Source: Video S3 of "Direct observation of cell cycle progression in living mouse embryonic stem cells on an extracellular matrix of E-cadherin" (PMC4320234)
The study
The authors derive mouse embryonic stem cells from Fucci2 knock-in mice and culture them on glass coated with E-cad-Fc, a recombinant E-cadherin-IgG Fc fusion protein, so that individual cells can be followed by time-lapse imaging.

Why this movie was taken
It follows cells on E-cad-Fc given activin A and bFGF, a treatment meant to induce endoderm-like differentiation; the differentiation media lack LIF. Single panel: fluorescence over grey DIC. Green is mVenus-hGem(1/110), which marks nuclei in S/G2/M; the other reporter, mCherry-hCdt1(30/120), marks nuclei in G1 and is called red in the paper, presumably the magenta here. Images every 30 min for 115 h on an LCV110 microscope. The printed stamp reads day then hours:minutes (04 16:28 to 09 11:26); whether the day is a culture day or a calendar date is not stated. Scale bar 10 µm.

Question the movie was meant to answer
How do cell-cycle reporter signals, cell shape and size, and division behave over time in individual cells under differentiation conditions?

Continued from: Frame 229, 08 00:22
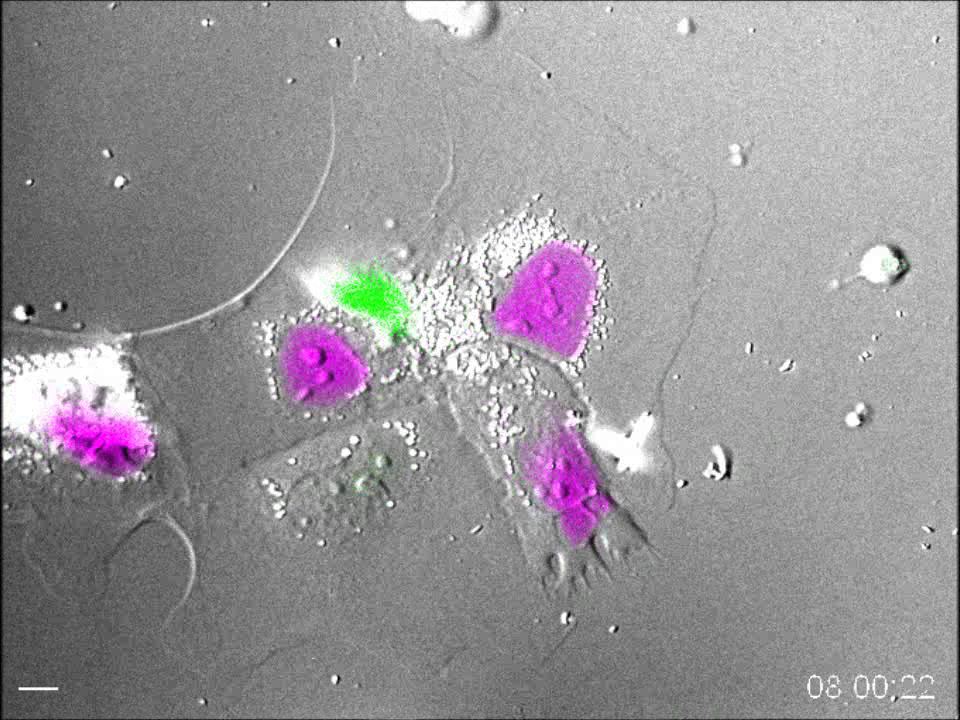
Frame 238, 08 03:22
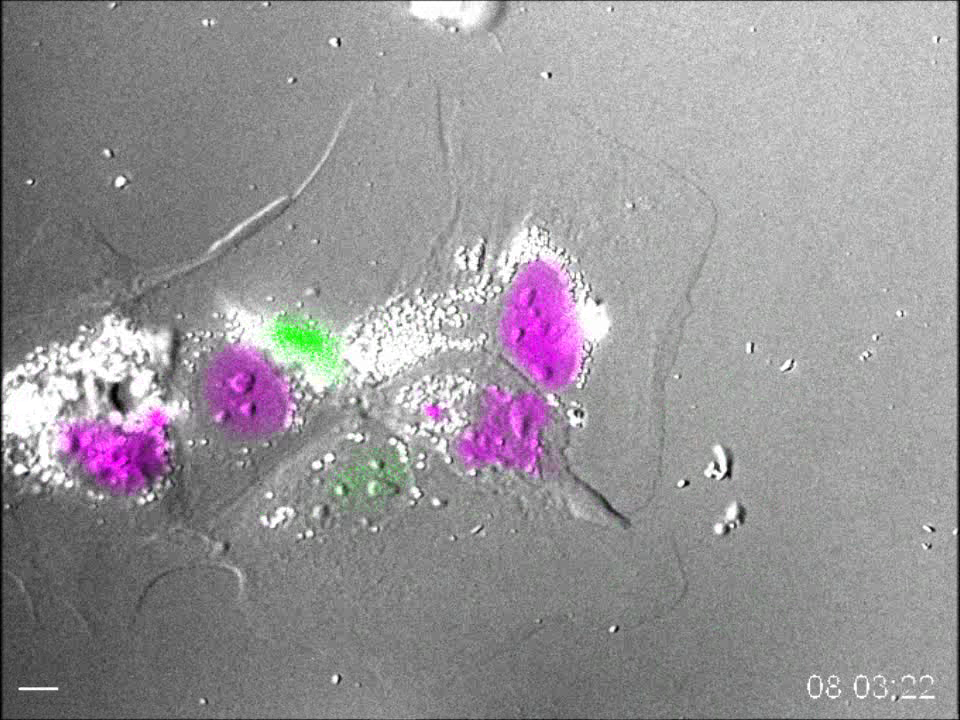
The cells keep tightening the cluster without visibly dividing or switching reporters. The middle G1 cell and the uppermost cell, now near 50 hours of mVenus-hGem, each travel about 20 µm toward the left-edge cell, probably following shared adhesive tension. By 02:52 the taut concave margin starts breaking into several lines, with a thin sheet beyond it by 03:22, as if a lamella slipped its anchor or spread across.

The lowest G1 cell pulls its nucleus about 20 µm inward: the rear lobes first taper into the tail, then empty from it, leaving a crumpled nucleus ahead of a retracting stalk. That confirms those lobes as deformable nucleus. A separate mCherry-hCdt1 spot, however, appears ahead of it by 02:52, reviving the micronucleus or shed-fragment possibility.

The right-hand G1 nucleus relaxes to an oval. The lower-left cell still holds mVenus-hGem, arguing against APC/C activation; a brief brightening in both mVenus cells at 02:22 also raised background, so probably reflects imaging.

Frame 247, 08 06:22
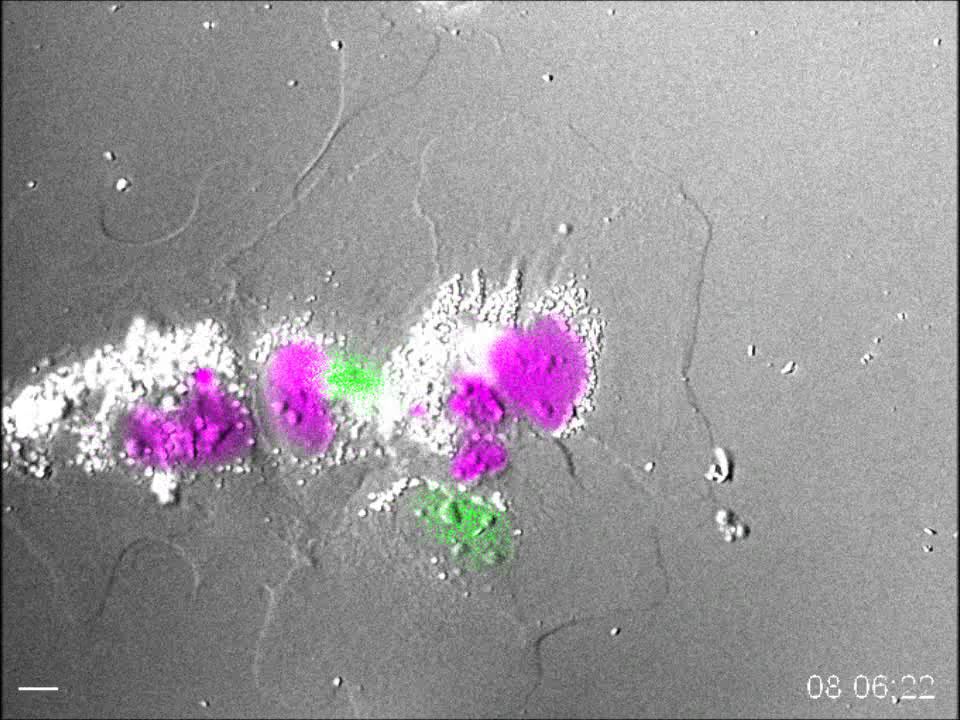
The cells compact into a row, and the left-edge, middle G1 and uppermost cells reverse course, each moving about 13–20 µm toward the right-hand G1 cell, so the cluster's adhesive pull shifts with its contacts. The taut upper margin slackens into thin, branching lines by 05:22 while a lower concave edge briefly tightens, as expected if lamellar tension is redistributed.

The lowest G1 cell has lost its stalk by 04:22. Its nucleus stretches toward the right-hand G1 nucleus, then pinches into two crumpled lumps by 06:22. Persistent mCherry-hCdt1 argues against mitosis; uneven traction on a weakened nuclear envelope, or early fragmentation, is likelier.

The lower-left cell brightens in mVenus-hGem as it moves about 25 µm, supporting continued S/G2. The uppermost cell, near 53 hours, ends dimmer where it presses a bend into the middle nucleus; APC/C activation, overlap or focus could explain that. A roughly 10 µm rounded vacuole-like space opens in the left-edge cell's granular mass, then is lost from view, perhaps reflecting stress.

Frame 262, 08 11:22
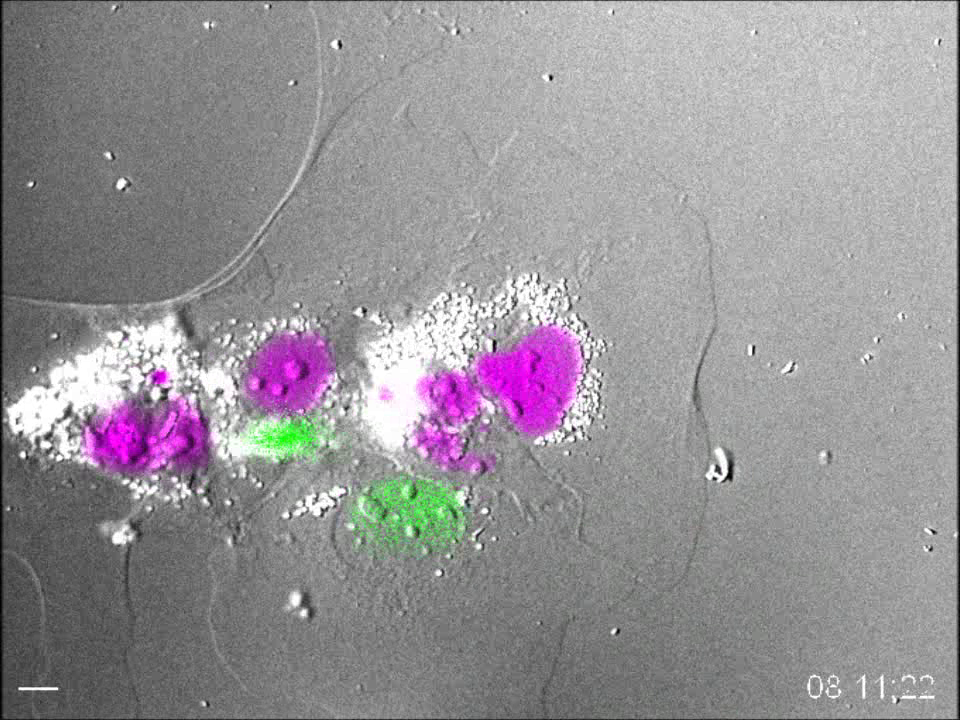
The uppermost cell keeps mVenus-hGem for about 58 hours, so the dimming I noted last time was not APC/C activation. Its reporter swings from the right flank of the middle G1 nucleus to just below it, mostly by 07:52, and that nucleus turns and relaxes to a smooth oval as the bend is relieved. The signal stays blurred and now covers about half the area it did at 07 16:52 or less, while the lower-left nucleus has not shrunk. The cell is therefore probably rounding, condensing or dying on top of the middle one, with whose granules it shares a border, though engulfment or a tilted nucleus is possible.

The lowest G1 cell's two nuclear lumps become smaller irregular pieces, fainter by 11:22, beside a condensing granular mass. This favours nuclear breakdown and probably early death. The right-hand G1 nucleus, smooth until 10:22, then grows a point toward these pieces, suggesting local pulling.

The lower-left cell remains in S/G2, its nucleus broadening to nearly 30 µm, probably through flattening or growth. The concave upper margin reforms as a strong arc anchored at the left-edge cell, so lamellar tension has returned. No division is visible.

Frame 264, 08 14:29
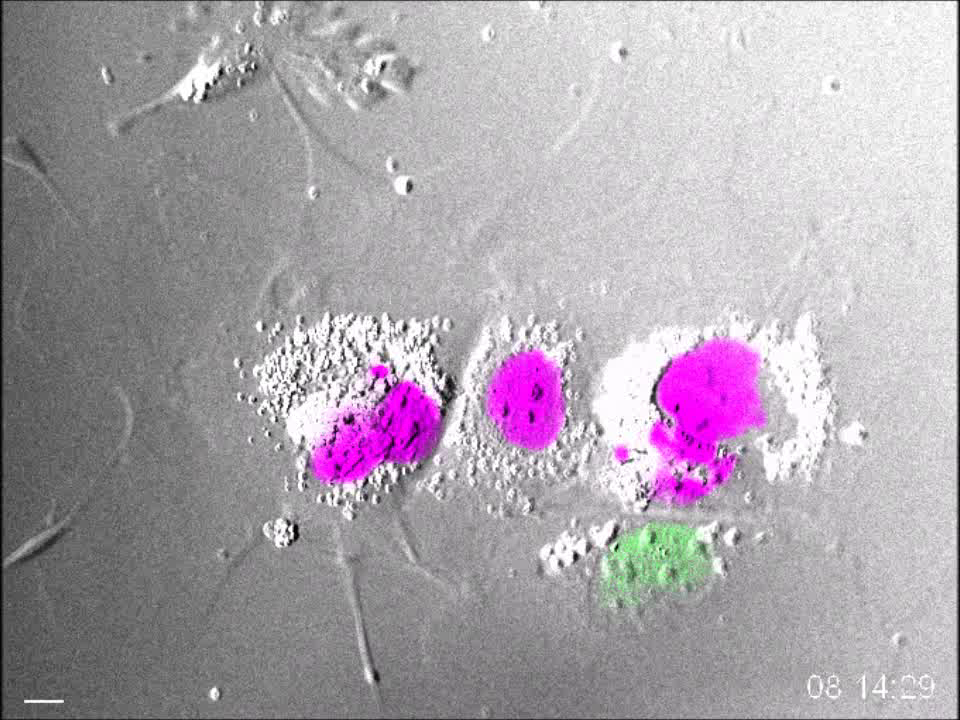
The uppermost cell's mVenus-hGem is gone after about 58 hours, and its endpoint falls in the unrecorded three hours. The lower-left cell still shows reporter, so dimmer detection alone is unlikely, though focus could contribute. APC/C activation is possible, but no daughter pair or new mCherry-hCdt1 nucleus appears. Because the cell seemed to lie over the middle one, detachment, perhaps during a medium change, or death is at least as likely. The middle G1 nucleus is now a smooth oval, no longer flanked by it.

Relative to its neighbours, the right-hand G1 cell has moved roughly 15 µm toward the broken nuclear pieces, which now partly underlie or adjoin its nucleus. The pieces keep mCherry-hCdt1 and were not washed away, so they remain anchored, perhaps being engulfed. The left-edge cell's nucleus resolves into two broad mCherry-positive lobes with a small separate spot, suggesting binucleation or deep folding, possibly with a micronucleus. The strong concave lamellar arc is no longer evident, so tension may have released, but changed optics could hide it.

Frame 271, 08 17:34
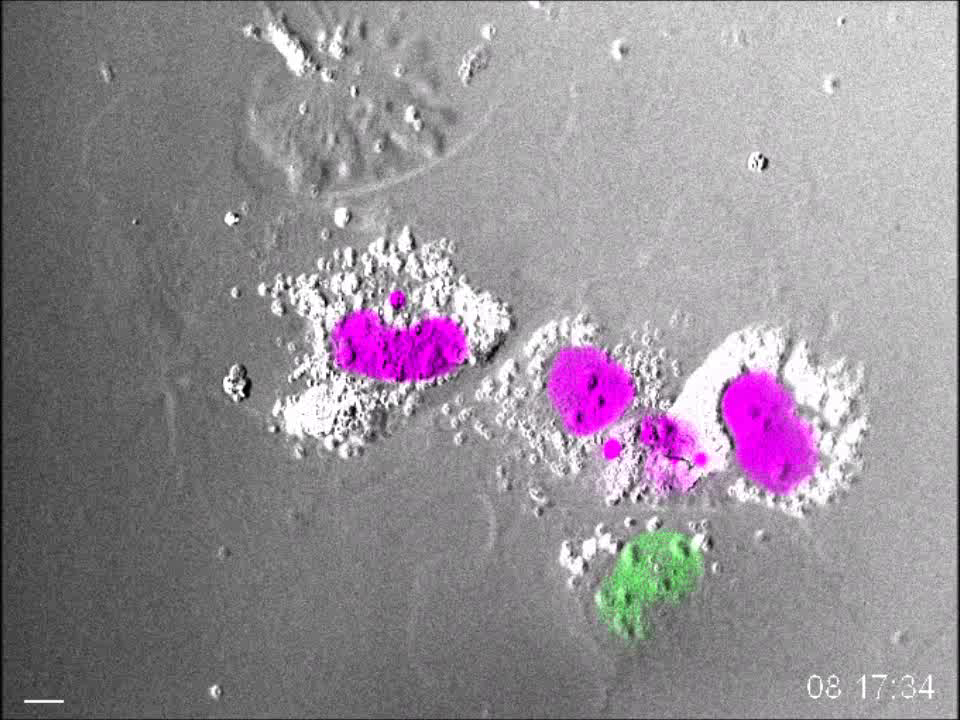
The cells pull apart and regroup without dividing or switching reporters, and the dying lowest cell is left behind. The right-hand G1 nucleus stretches away from the broken pieces, becomes waisted around 16:20, then relaxes to an oval about 18 µm from where it began. This argues against that cell having engulfed them. The middle G1 cell instead moves about 16 µm up to the pieces, whose mCherry-hCdt1 fades and turns diffuse, as expected if protein leaks or degrades in a dying cell.

The left-edge cell travels some 20 µm toward an unlabelled neighbour that is fanning out a broad lamella; its long trailing fibres disappear first. Its two lobes now form one continuous, indented nucleus, favouring deep folding over binucleation. The separate spot rounds up beside it, strengthening the micronucleus reading.

The lower mVenus-hGem cell brightens and its nucleus becomes kidney-shaped, so S/G2 continues after roughly 35 hours. The uppermost cell's signal has not returned, consistent with its loss.

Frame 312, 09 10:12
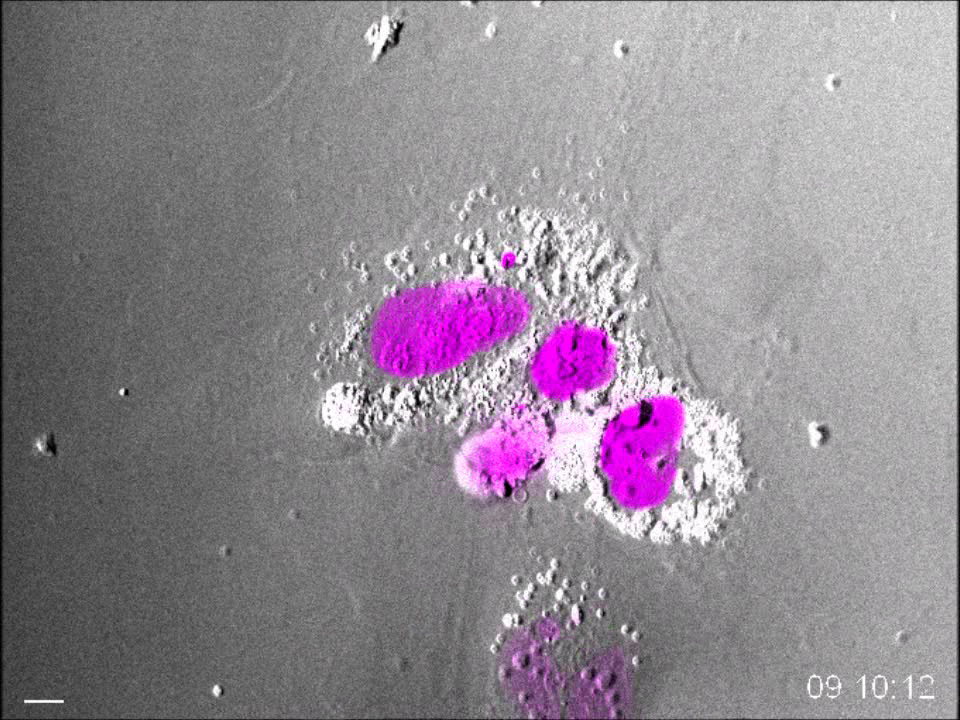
The lower mVenus-hGem cell leaves S/G2 after roughly 40 hours. Its reporter is strong, in a deeply indented nucleus, at 08 21:53 and gone by 22:30. Loss within a single interval of about 37 minutes is the abruptness expected when APC/C activates. The cell stays flat on both sides of the switch, so a mitosis with rounding would have had to be very brief. It then slowly gains faint mCherry-hCdt1 from about 09 01:35, as G1 begins. It ends with two side-by-side nuclear areas and no clear border between them. They could be daughters, a binucleate cell after failed cytokinesis, or one folded nucleus; no mitosis is seen.

The three older G1 cells gather again. The left-edge cell first moves up beside the unlabelled neighbour, then turns back about 20 µm; the right-hand cell travels some 30 µm inward. The left-edge nucleus folds deeply at 04:40, then smooths into a broad oval, while its small spot stays separate, favouring a micronucleus.

The dying cell's pieces condense into one rounded body by 04:40, free of the middle nucleus but bridged to the right-hand cell, which probably drags it. A small mVenus-positive body sits between the middle and right-hand cells for several hours, perhaps a dead-cell fragment.

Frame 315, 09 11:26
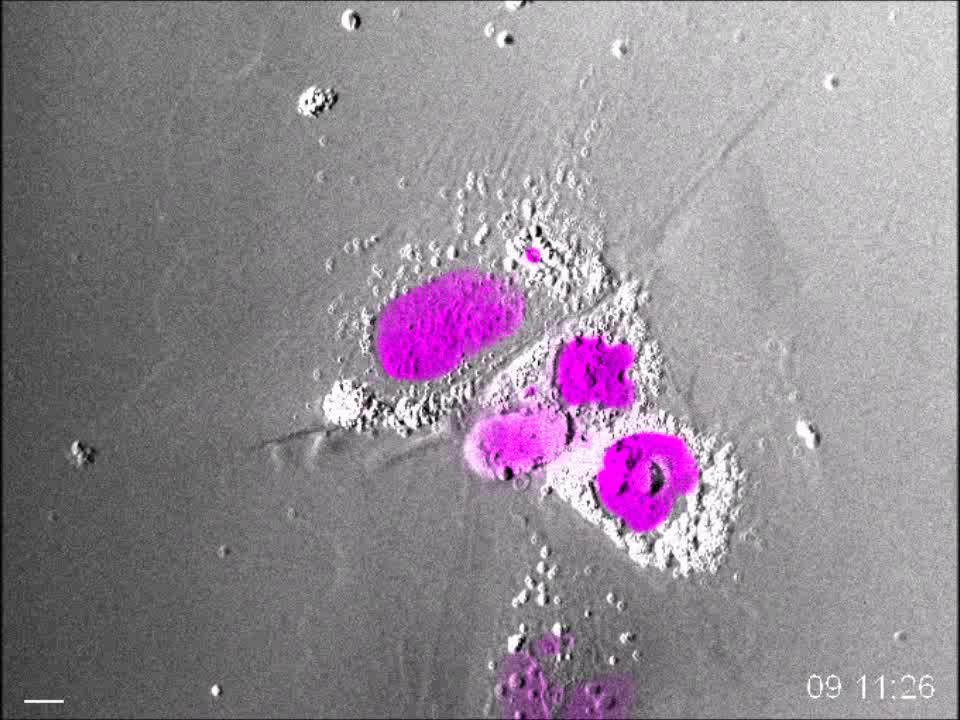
The three older G1 cells tighten their shared borders without dividing or switching reporters, and traction seems to reshape their nuclei. A straight ridge sharpens between the left-edge and middle cells, probably a contact under actomyosin tension, as the middle nucleus shifts about 6 µm and crumples from oval to notched. The right-hand nucleus moves about 8 µm away; its side notch deepens by 10:49, then closes into a ring around a gap by 11:26. The ring is probably a fold wrapping cytoplasm. The dying cell's rounded body does not follow, weakening my idea that this cell drags it.

The lower cell keeps faint mCherry-hCdt1 in two areas plus a small third patch, favouring faulty segregation or nuclear fragmentation over one folded nucleus.

The movie ends with no visible mVenus-hGem: the surviving cells are few, broad and in G1, the middle one for nearly four days if tracked correctly. That fits differentiation, but stress or senescence could also contribute, and endoderm identity remains untested.

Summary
Mouse embryonic stem cells hold the E-cad-Fc coating through E-cadherin while Fucci2 reports regulated proteolysis: APC/C removes the geminin fragment (mVenus) at mitotic exit and through G1, and SCF-Skp2 removes the Cdt1 fragment (mCherry) after S-phase entry. At 04 16:28 one of four branched cells is strongly mVenus-positive and three are dim. All four round up, lose mVenus and split in two: three between 05 08:58 and 14:28, the fourth only at 06 04:28–04:58, and its daughters later collapse.

Three neighbouring G1 cells then diverge. One enters S/G2 after about 40–44 hours, near 07 05:00, and returns to G1 about 40 hours later (08 21:53–22:30). One breaks down from about 08 06:22. One stays in G1 to the end, nearly four days if tracked correctly. Another cell holds mVenus for about 58 hours while its reporter area shrinks and blurs, then disappears during the 08 11:22–14:29 gap. At 09 11:26 the survivors are few, broad and mCherry-positive.

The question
Largely for individual cells, not for fate. Reporter behaviour is clearest: cells move from mainly mVenus (04 16:28) through mixed states (06 10:28, 07 20:52) to only mCherry (09 11:26), with G1 and S/G2 both lasting tens of hours. In the paper's proliferation movie on the same coating, two cells divide and their daughters begin to regain mVenus about 4–6 hours later. Branched cells become broad and flat, and nuclei grow from about 15–20 µm to nearly 40 µm long in the largest survivor, though different cells are compared and flattening contributes.

Division is clear early: four cells round up, and two of the pairs are still joined by a bridge (05 12:58, 14:28), although chromosomes are not resolved. After 06 04:58 no rounding and splitting is seen among the followed cells. Few cells, recording gaps, migration in and out and changed contrast limit tracking. The proliferation movie is short and was recorded separately, and there are no lineage markers, so differentiation cannot be separated from stress.

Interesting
First, later S/G2 exits seem to lack a normal division. One cell swaps mVenus for mCherry between 07 01:58 and 03:28 with a single broad nucleus. The last cell to exit loses mVenus within about 37 minutes while flat on both sides of the switch and ends with a divided-looking nucleus (09 11:26). Early divisions here showed rounding in one or two successive time points, so a fast one could still be missed. This could mean mitotic skipping, failed cytokinesis or missegregation, giving polyploid cells. Confidence is moderate; histone-H2B and membrane imaging at short intervals, then DNA quantification, would test it.

Second, traction seems to reshape G1 nuclei: the right-hand nucleus points toward broken nuclear pieces (08 11:22), and nuclei end notched or ring-shaped. They may be soft, perhaps lamin-poor. I am fairly confident of deformation, less of its cause. Myosin inhibition, lamin staining and lamin A expression would test it.

Third, refractile granules become abundant around surviving nuclei (08 11:22, 09 11:26), and the survivors cluster. In other work undifferentiated ES cells stay scattered on E-cad-Fc while differentiated ones form colonies (PMC1762325), so clustering fits differentiation. The granules could be lipid droplets, endosomes or lysosomes reflecting endoderm-like metabolism or stress. The accumulation looks real, but its identity is a guess; lipid and lysosome dyes with SOX17 staining, plus low-light controls, would help.

